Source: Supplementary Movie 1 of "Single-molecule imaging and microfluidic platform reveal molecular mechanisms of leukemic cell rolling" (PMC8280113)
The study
The authors perfuse human leukemic progenitor cells (KG1a line) through a microfluidic chamber whose surface is coated with recombinant human E-selectin, mimicking endothelium under blood flow, and image selectin ligands on the live cells by fluorescence microscopy.

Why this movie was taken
It is part of the basic description of cells on E-selectin at different flow strengths. Untreated KG1a cells are immunolabelled for CD44, an E-selectin ligand on the cell surface, with an Alexa-Fluor-647-conjugated antibody (clone 515); this is the only marker, shown in blue on a dark background. Imaging is wide-field epi-fluorescence with 30 ms exposures. The shear stresses cover 1 to 8 dyne cm-2 (0.1 to 0.8 Pa). The movie opens with a text card reading 1 dyne cm-2; similar cards probably introduce the other shear stresses, but this is not confirmed. The view is a tall, narrow single panel. No flow direction or real frame interval is given. Scale bar 20 µm.

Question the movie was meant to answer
What does the CD44-labelled cell surface look like while cells interact with E-selectin under flow, and does it depend on shear stress?

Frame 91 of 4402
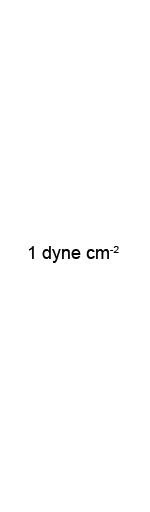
KG1a cells, a human leukemic progenitor line, stand in here for blood-borne cells slowing down on inflamed or bone-marrow endothelium. The chamber floor supplies only recombinant E-selectin, so any adhesion depends on ligands the cells carry themselves. One of these is CD44, which binds E-selectin when its glycans bear sialyl-Lewis-x-type sugars. From other work, selectin bonds form and break quickly: flow pushes the cell forward, bonds at the rear are loaded and fail, new ones form ahead, and the cell rolls instead of being swept away. Also from other work, rolling leukocytes flatten at the contact and can pull their membrane into long tethers, which share the load among bonds and steady rolling as shear rises.

The antibody reports where CD44 lies on the surface, whether or not it is bound to E-selectin. The experiment asks whether that distribution, and any membrane extensions carrying CD44, change between 1 and 8 dyne cm⁻².

No cell is visible yet: this frame is a card announcing 1 dyne cm⁻², the gentlest condition. At this shear, drag on each cell should be low, so I would guess that a few bonds can hold it, with slow rolling and modest membrane pulling, but adhesion, rolling and CD44 pattern all remain to be seen.

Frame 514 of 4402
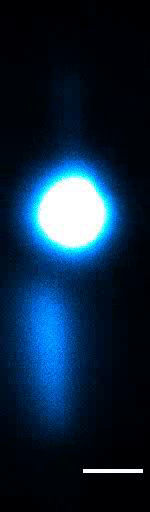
E-selectin is holding this KG1a cell in continuous rolling adhesion: it advances about 29 µm, roughly one and a half times its apparent width, without detaching, creeping for long stretches but moving about three times faster midway. Neighbours pass as long defocused streaks, as expected of cells carried freely above the surface. This fits rapid bond turnover, with rear bonds failing as new ones form ahead.

The cell also draws its membrane into thin CD44-bearing processes. First one trails behind, probably a tether anchored to E-selectin. While it is still there, two short processes appear on the leading side and are carried forward with the body. The trailing process is then lost, and within about 30 frames a single long process stands ahead instead, reaching about 35 µm before it blurs, presumably as it leaves the focal plane. In rolling neutrophils a released tether can swing forward as a "sling" (PMC4928115). That sequence would fit here, but the swing itself was not seen.

My guess of modest membrane pulling at 1 dyne cm⁻² was too low. The cell body is saturated, so its CD44 pattern remains unreadable.

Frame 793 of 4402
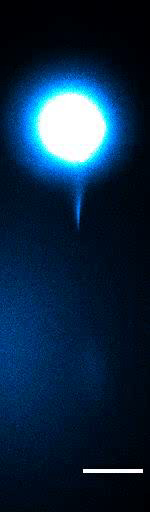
The KG1a cell keeps rolling on E-selectin, advancing another 29 µm or so, and uses up its leading process as it goes. That long process was only temporarily out of focus: it is sharp again early on, still about 35 µm long with its tip standing still, then blurs and returns about 18 µm long. Most of the shortening comes from the body closing over it, but the tip also retreats about 9 µm against the flow. A free process should be carried downstream, so the still tip suggests it was held on E-selectin and overrun, as slings are in other rolling leukocytes. The retreat means the membrane also recoiled or slipped toward the cell.

Before the leading process vanishes, a separate tether appears behind, so it cannot be that process after being overrun. Its tip slips forward a few micrometres as the body lurches about 2.5 µm, then halts while the body advances, stretching it to nearly 30 µm. Finally the tip jumps forward about 7 µm and dims, suggesting that rear bonds failed and the membrane partly recoiled or lifted. Adhesion therefore seems to extend well beyond the cell body, via CD44-bearing membrane, even at this presumably unchanged low shear.

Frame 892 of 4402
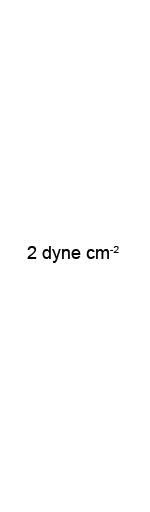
The system now moves to 2 dyne cm⁻², so this frame shows no cell and no response yet. The card also supports the assumption that the KG1a rolling, trailing tether and overrun leading process seen so far all belong to 1 dyne cm⁻².

Doubling the wall shear should roughly double the drag and torque on an adherent cell. For a cell this size I estimate a rise from around 100 to 200 pN, which the E-selectin bonds must share. Rear bonds could then fail sooner and speed up rolling. In other rolling leukocytes, however, longer or more numerous tethers partly offset the extra load by lengthening the lever arm and spreading force over more bonds. If KG1a cells do the same, CD44-bearing tethers should lengthen or multiply while speed rises less than twofold. Whether the same cell is followed is unknown, so differences between single cells could mimic a shear effect.

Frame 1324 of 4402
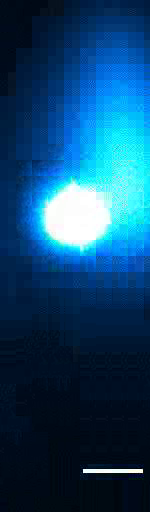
At 2 dyne cm⁻², E-selectin still holds a KG1a cell in rolling adhesion. It advances about 55 µm without detaching, mostly creeping but with bursts, the largest about 13 µm within some 30 frames. Such irregular steps fit small sets of bonds that load and then fail together.

A single CD44-bearing tether trails behind. After the large burst its tip stays roughly still while the body moves on, stretching it to about 15 µm. A passing out-of-focus cell then hides the scene for a moment. When it clears, the tether is gone and a sharp process nearly 30 µm long extends ahead. The tether probably released and was carried forward as a sling, although the swing was hidden and a separate process cannot be excluded. The body then closes over this process, which blurs and shortens to about 10 µm before glare from another passing cell covers it. Behind, only a short new stub appears.

Speed per frame is about 1.5 times the average at 1 dyne cm⁻², if frame intervals match. Tethers are neither longer nor clearly more numerous, so my prediction is only half supported.

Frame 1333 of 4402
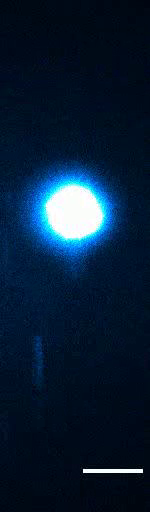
E-selectin still holds the KG1a cell as its neighbour's glare clears. The neighbour was probably carried past in free flow, while the adherent cell has shifted only about 1-2 µm, which glare around its edge makes uncertain. Two similarly labelled cells can therefore behave very differently depending on whether they have bonded to the floor.

The clearer view shows no sign of the leading process, which had already shortened to about 10 µm before the glare as the body closed on it. The cell has probably overrun or retracted the rest, although that last step was not clearly seen. Behind, the cell bears a faint, tapering CD44-positive extension about 13 µm long, probably a tether lifted partly out of focus. It could be the earlier stub lengthened or a new tether.

Farther back and to one side, a faint detached streak is probably a small labelled particle or shed membrane smeared by flow, though a fragment left on E-selectin is possible.

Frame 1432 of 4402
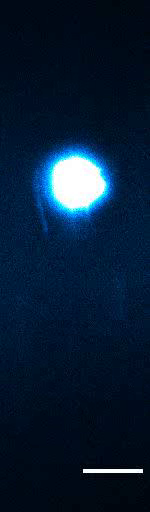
E-selectin still holds the KG1a cell, which rolls another 10 µm or so. It creeps at first, then covers over a third of that distance in the last sixth of the interval, including about 3 µm in a single lurch. Just before this surge the cell is drawn to a point at its rear, with a short CD44-bearing spike. Afterward the point is gone and the rear is rounder, so a loaded rear attachment probably failed and the body lurched forward. In rolling neutrophils, breaking of one tether produces the same kind of forward microjump (PMC4928115).

Midway, a thin slanted strand about 20 µm long briefly lies behind the cell, and another now lies along its flank. Either could be a tether of this cell, but neither is seen to persist. Slender, slightly curved strands with much the same slant also pass well away from the cell, so both are at least as likely to be labelled particles or shed membrane carried past. A tether swinging forward cannot be inferred from them.

Faint flow-aligned streaks come and go at new positions, so the earlier detached streak was probably a passing particle, not a fragment left on E-selectin.

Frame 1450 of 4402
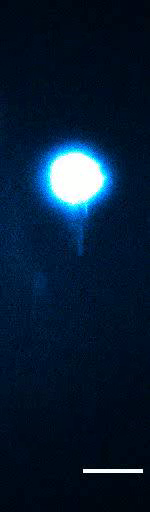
E-selectin still holds the KG1a cell, which creeps forward by less than 2 µm, without another surge like the last one. A labelled neighbour sweeps past behind and to one side as a broad blur that is soon gone, so flow continues while bonds restrain this cell.

The cell now trails a CD44-bearing tether about 17 µm long from a faint, tapering base. The neighbour's glare hides this region just beforehand and the body hardly moves, so anchorage of its tip is likely rather than shown. The base could be membrane drawn into a cone by the load, or a second, defocused tether. The strand along the flank is gone, as expected if it was only carried past. It probably did not become this tether, whose tip lies several micrometres farther upstream; more likely the tether is new or was out of focus. No process is visible ahead.

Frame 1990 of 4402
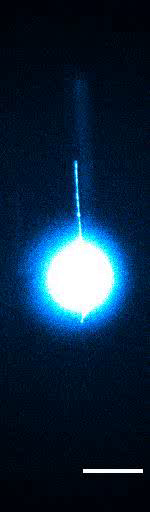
At 2 dyne cm⁻², E-selectin lets the KG1a cell roll about 29 µm farther, faster at first and then slower. It briefly bears two short tethers, later a faint one about 24 µm long. When that one is lost, a beaded CD44-bearing process about 20 µm long is sharp ahead; it had already shown there as a blur, so it need not be the released tether. The process then blurs and shortens as the body closes on it.

A card then announces 4 dyne cm⁻², and another cell, starting far upstream, rolls about 29 µm. Its front is first drawn to a point. A leading process then appears, out of focus and roughly 80 µm long, by far the longest so far. Its tip and a bright bead on it travel upstream toward the cell, so the membrane recoils by about 30 µm against the flow. The tip then stops, and stays still while the body advances, closing the gap to about 25 µm. Recoil followed by holding fits a sling that shortened and then bound E-selectin.

As the body surges about 5 µm, a second, defocused process lengthens downstream beside the first. It persists and stays aligned with the cell, so it is a process, not a passing cell. Trailing stubs stay under about 10 µm.

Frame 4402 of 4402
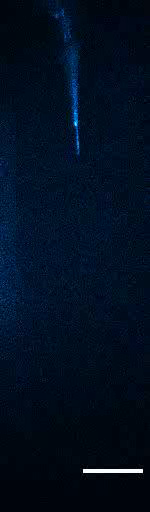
Across the rest of the movie, KG1a cells keep rolling on E-selectin as shear is stepped up, drawn out at both ends by CD44-bearing membrane. At 4 dyne cm⁻², the cell overruns its first sling, while a second, about 45 µm long, holds its tip almost still, then disappears at once with about 30 µm left.

At 6 dyne cm⁻², a cell trails tethers in most frames, sometimes two, reaching 40-45 µm. Its leading process is overrun with the tip in place. Later, tethers about 35 µm long vanish within about 8 frames as a similarly long process appears ahead. This strongly suggests tether-to-sling conversion, although the swing was not resolved.

At 8 dyne cm⁻², a cell rolls over 100 µm, with the highest speed per frame, repeatedly gaining and overrunning slings of about 20 µm or less. Finally it rolls out of view downstream. Several tethers behind it converge on a tip that stays almost fixed, leaving the final strand, about 50 µm long to the limit of view. The strand is therefore that cell's tether bundle, still anchored, not an unidentified remnant. The bright spot about 10 µm from its tip lies near where two tethers had joined.

Longer, more numerous tethers at 6 and 8 dyne cm⁻² fit my prediction, but only one cell was followed per shear.

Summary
KG1a cells roll on E-selectin because short-lived bonds fail behind and form ahead, holding each cell against flow. CD44-bearing membrane extends this adhesion beyond the body. Cards announce five shears, 1, 2, 4, 6 and 8 dyne cm⁻² (frames 1, 809, 1697, 2337 and 3697), and one rolling cell is followed at each.

At 1 dyne cm⁻² a cell rolled about 61 µm, creeping with faster episodes. A leading process about 35 µm long was overrun and partly recoiled, while a trailing tether stretched to nearly 30 µm, then let go (by 793). At 2 dyne cm⁻², a 15 µm tether was lost as a process nearly 30 µm long appeared ahead (1169-1185). At 4 dyne cm⁻² a sling roughly 80 µm long recoiled by about 30 µm, then held while the body closed on it, and a second extended beside it (1833-1990). At 6 dyne cm⁻² tethers reached 40-45 µm, sometimes in pairs, and were replaced by a leading process (3145-3153). At 8 dyne cm⁻² the cell left view, its tether bundle still anchored behind it (4402). Unlabelled neighbours cannot be seen, but labelled ones swept past, consistent with free flow and local bonding.

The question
The movie answers partly. CD44 runs along thin trailing tethers and leading slings at every shear, as well as on the cell body. Published work on KG1a cells likewise finds CD44 along entire tethers and slings, averaging about 17 and 16 µm on recombinant E-selectin (PMC9878504). How CD44 is arranged on the body cannot be read, because that signal is saturated.

Shear dependence is suggestive only. Tethers and slings already form at 1 dyne cm⁻². Trailing tethers were longest, and present in most frames, at 6 and 8 dyne cm⁻², but those at 2 and 4 were no longer than at 1, and the longest sling was at 4. Speed per frame was about 8.7, 12, 15, 9 and 20 µm per 100 frames at 1, 2, 4, 6 and 8 dyne cm⁻². The low value at 6 may mean a different frame interval or a slower cell. Earlier work reports rolling velocity rising linearly with shear on this surface (cited in PMC9878504). One cell per shear cannot separate shear from cell-to-cell variation, and focus limits detection.

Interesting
First, trailing tethers are repeatedly lost as long leading processes appear, suggestively at 1 (297-329), more closely in time at 2 (1169-1185) and most clearly at 6 dyne cm⁻² (3145-3153). Slings in neutrophils are described above 6 dyn cm⁻² (PMC4928115), so KG1a cells may release longer or softer membrane at lower shear. I am fairly confident of conversion at 6 and less so at 1 and 2, because the swing was never resolved. Faster, side-view imaging with cortical actin perturbed would test this.

Second, forward lurches coincide with rear attachments slipping or vanishing (681-689, 785-801, 1425-1433), as in the microjumps of neutrophils when a tether breaks (PMC4928115). My confidence is moderate. Tracking tether tips and bodies in many cells, with E-selectin density varied, would show whether releases precede lurches.

Third, slings recoil against the flow and then stop. At 4 dyne cm⁻² a tip and a bead moved upstream before the tip held still (1833-1905). This could be elastic shortening of membrane followed by new bonding; confidence in the recoil is high, in the bonding moderate. Footprint imaging by TIRF with a membrane dye, and calcium chelation, which breaks selectin bonds, would test where slings are anchored. The same tests could show whether the spot on the final strand, near a junction of two tethers, is an anchor or a CD44 cluster.

